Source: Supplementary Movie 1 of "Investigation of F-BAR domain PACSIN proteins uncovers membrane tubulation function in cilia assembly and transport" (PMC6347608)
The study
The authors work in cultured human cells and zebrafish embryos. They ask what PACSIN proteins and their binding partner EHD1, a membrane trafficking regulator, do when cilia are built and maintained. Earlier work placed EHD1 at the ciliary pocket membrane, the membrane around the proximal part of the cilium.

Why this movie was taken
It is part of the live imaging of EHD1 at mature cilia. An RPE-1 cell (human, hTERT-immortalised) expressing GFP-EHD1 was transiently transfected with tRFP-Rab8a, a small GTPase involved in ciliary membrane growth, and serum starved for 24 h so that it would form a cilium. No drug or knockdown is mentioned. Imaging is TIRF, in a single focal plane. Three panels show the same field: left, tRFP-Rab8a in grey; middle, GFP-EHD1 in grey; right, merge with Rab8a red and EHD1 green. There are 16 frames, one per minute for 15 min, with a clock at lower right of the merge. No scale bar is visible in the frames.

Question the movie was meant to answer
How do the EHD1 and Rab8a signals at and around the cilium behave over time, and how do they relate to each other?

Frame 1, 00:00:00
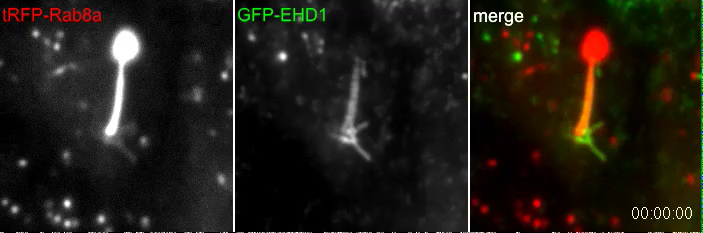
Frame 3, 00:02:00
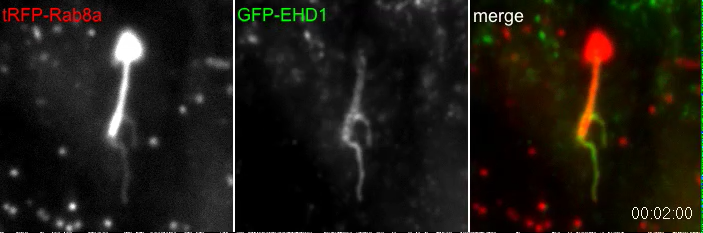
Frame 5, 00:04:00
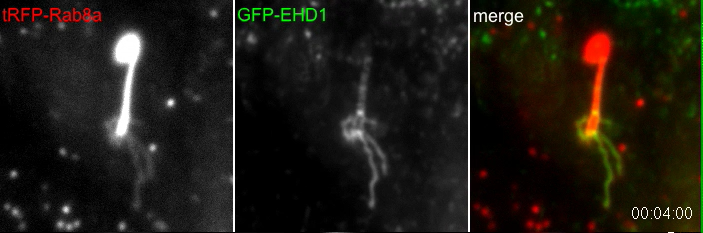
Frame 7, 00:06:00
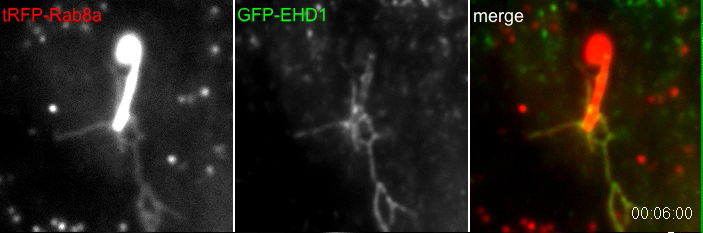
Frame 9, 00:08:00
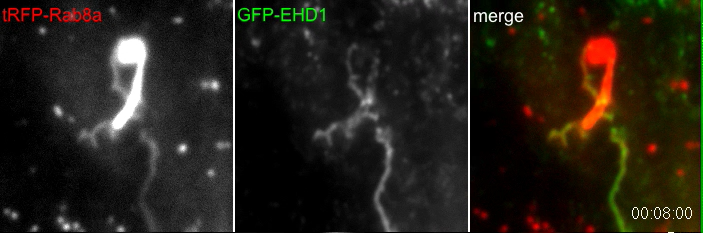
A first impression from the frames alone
The EHD1 sheath may be spent to build tubules, progressively uncovering the cilium. Seen: EHD1 on the distal shaft fades from continuous at 0 min to sparse by about 10 min, over the same period that base tubules multiply and lengthen and one appears to detach. Inference: the pocket sheath could be a membrane or coat reservoir that flows into tubules, with detachment making the loss permanent. That would convert a submerged cilium into a more exposed one within minutes. The coincidence does not establish transfer; bleaching, tilt or independent uncoating remain possible.

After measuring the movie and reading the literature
Protein coat leaves cilium as membrane tubes grow
In the one cell filmed, the EHD1 protein around the upper cilium almost disappears within about 12 minutes while EHD1-covered membrane tubes grow from the cilium's base, a coincidence the authors already report from this movie; whether the protein moves into the tubes, or the cilium becomes uncovered, is untested.

Three tests that the full claim needs could not be run: following labelled sheath EHD1 into tubules, watching a coat-independent pocket marker, and measuring exposure of the cilium. What follows is one cilium in one movie.

A primary cilium in RPE-1 cells often sits in a pocket of plasma membrane that EHD1 can coat. The first reader saw that coat fade along the upper shaft while tubules multiplied, and proposed that the sheath is spent on tubules and the cilium uncovered.

The observation holds. At fixed distances from the base, the two distal bands of shaft EHD1 are down 78% and 91% by frame 13 after correction by off-cilium puncta; bands nearer the base lose only 30-58%. Traced tubule length rises from 119 to 306 pixels. Correction also changes the timing: much of the drop in the first three minutes is shared with the puncta, and sustained distal loss appears after frame 4, as the tubules lengthen. The two reach their half-way points around frames 6-8 and 7. Rab8a stays bright on the same stretch, arguing against simple tilt, though it is saturated.

Several measurements do not help the transfer idea. Changes in sheath and tubules do not correlate at the same minute; an earlier profile gave only rho -0.38, p=0.15; tubule roots cause rebounds at frames 9 and 12; background drifts in opposite directions on the two sides; and the seemingly constant total depends on thresholds and bleaching. Uncoating to cytosol with separate recruitment to tubules remains possible.

Removal of EHD1 on tubules is the authors' own proposal. They cite this movie for the correlation between EHD1 loss from the pocket and tubule generation, and Fig. 3h shows this cell with two breaks arrowed.

The added claim, that pocket membrane is used up and the cilium exposed, has no direct support here. LPAR1 marks pockets in about 95% of cells, including many without PACSIN2, and is not seen in tubules. That is evidence from PACSIN2, not EHD1 itself, in other, fixed cells. EHD1 is lost and regained in the cell shown in Fig. 2f, against permanence as a rule. In favour, fixed RPE cells show EHD1 where the cilium is inaccessible to antibody.

A side observation: the Rab8a shaft and neck broaden as EHD1 leaves. Saturation, bending and n=1 keep this a lead only.

Verdict: real, already in the source paper; the extension is untested and disfavoured.

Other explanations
1) Uncoating to cytosol plus separate recruitment to tubules: ~0.28. For: no same-minute coupling, published in/out trafficking. Against: half-times within about a minute of each other; continuous membrane. Neither decisive.
2) Tilt or lifting of the distal shaft out of TIRF as main cause: ~0.08. For: loss is mainly distal, cilium mask shortens 105 to 82 px, late shaft edges blur (contour gap 1.6 to 3.2 px), and background drifts. Against: Rab8a on the same stretch stays saturated and widens, though saturation could hide a moderate fall.
3) Bleaching, scaling or compression alone: ~0.04. It explains most of the early drop but not the 78-91% distal loss after correction.
4) Pocket membrane consumed and cilium exposed (a stronger form of the best explanation, inside its probability): ~0.06. For: EHD1 is inverse to antibody-accessible membrane in fixed RPE cells. Against: LPAR1 evidence; no exposure measurement.

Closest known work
PMC6347608 (opened; source, nearest): same cell, same correlation, same removal-by-tubules reading. Left as new: only the unproven additions (membrane spent, permanent loss, exposure) and my pixel numbers.
PMC4972980 (IN/OUT assay; opened, passages): in fixed RPE cells EHD1 is inverse to antibody-accessible ciliary membrane. Same link of EHD1 to the covered part; no live EHD1 loss or tubules in the passages read.
PMC11980590 (Rab11-Rab8 cascade; opened, passages): EHD1 depletion reduces cells with Rab8 long tubules, and it restates Rab8 removal on pocket tubules; no sheath depletion in the passages read.
PMC10509483 (abstract only): pocket endocytosis in ciliary resorption; different setting.

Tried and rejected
Bleaching as the whole cause: rejected for the distal shaft, accepted for most of the early drop. My own earlier statement that the fade precedes tubule growth: withdrawn after bleach correction. Minute-scale coupling: none at lag 0; one post hoc lag of +3 min not relied on. Flat total as proof of transfer: rejected. Upper-half-of-shaft measure: its position shifts as the neck broadens, so it was repeated at fixed distance from the base. Whole-field phase correlation: unreliable because tubules remodel. Movie 6 as replicate: unsuitable.

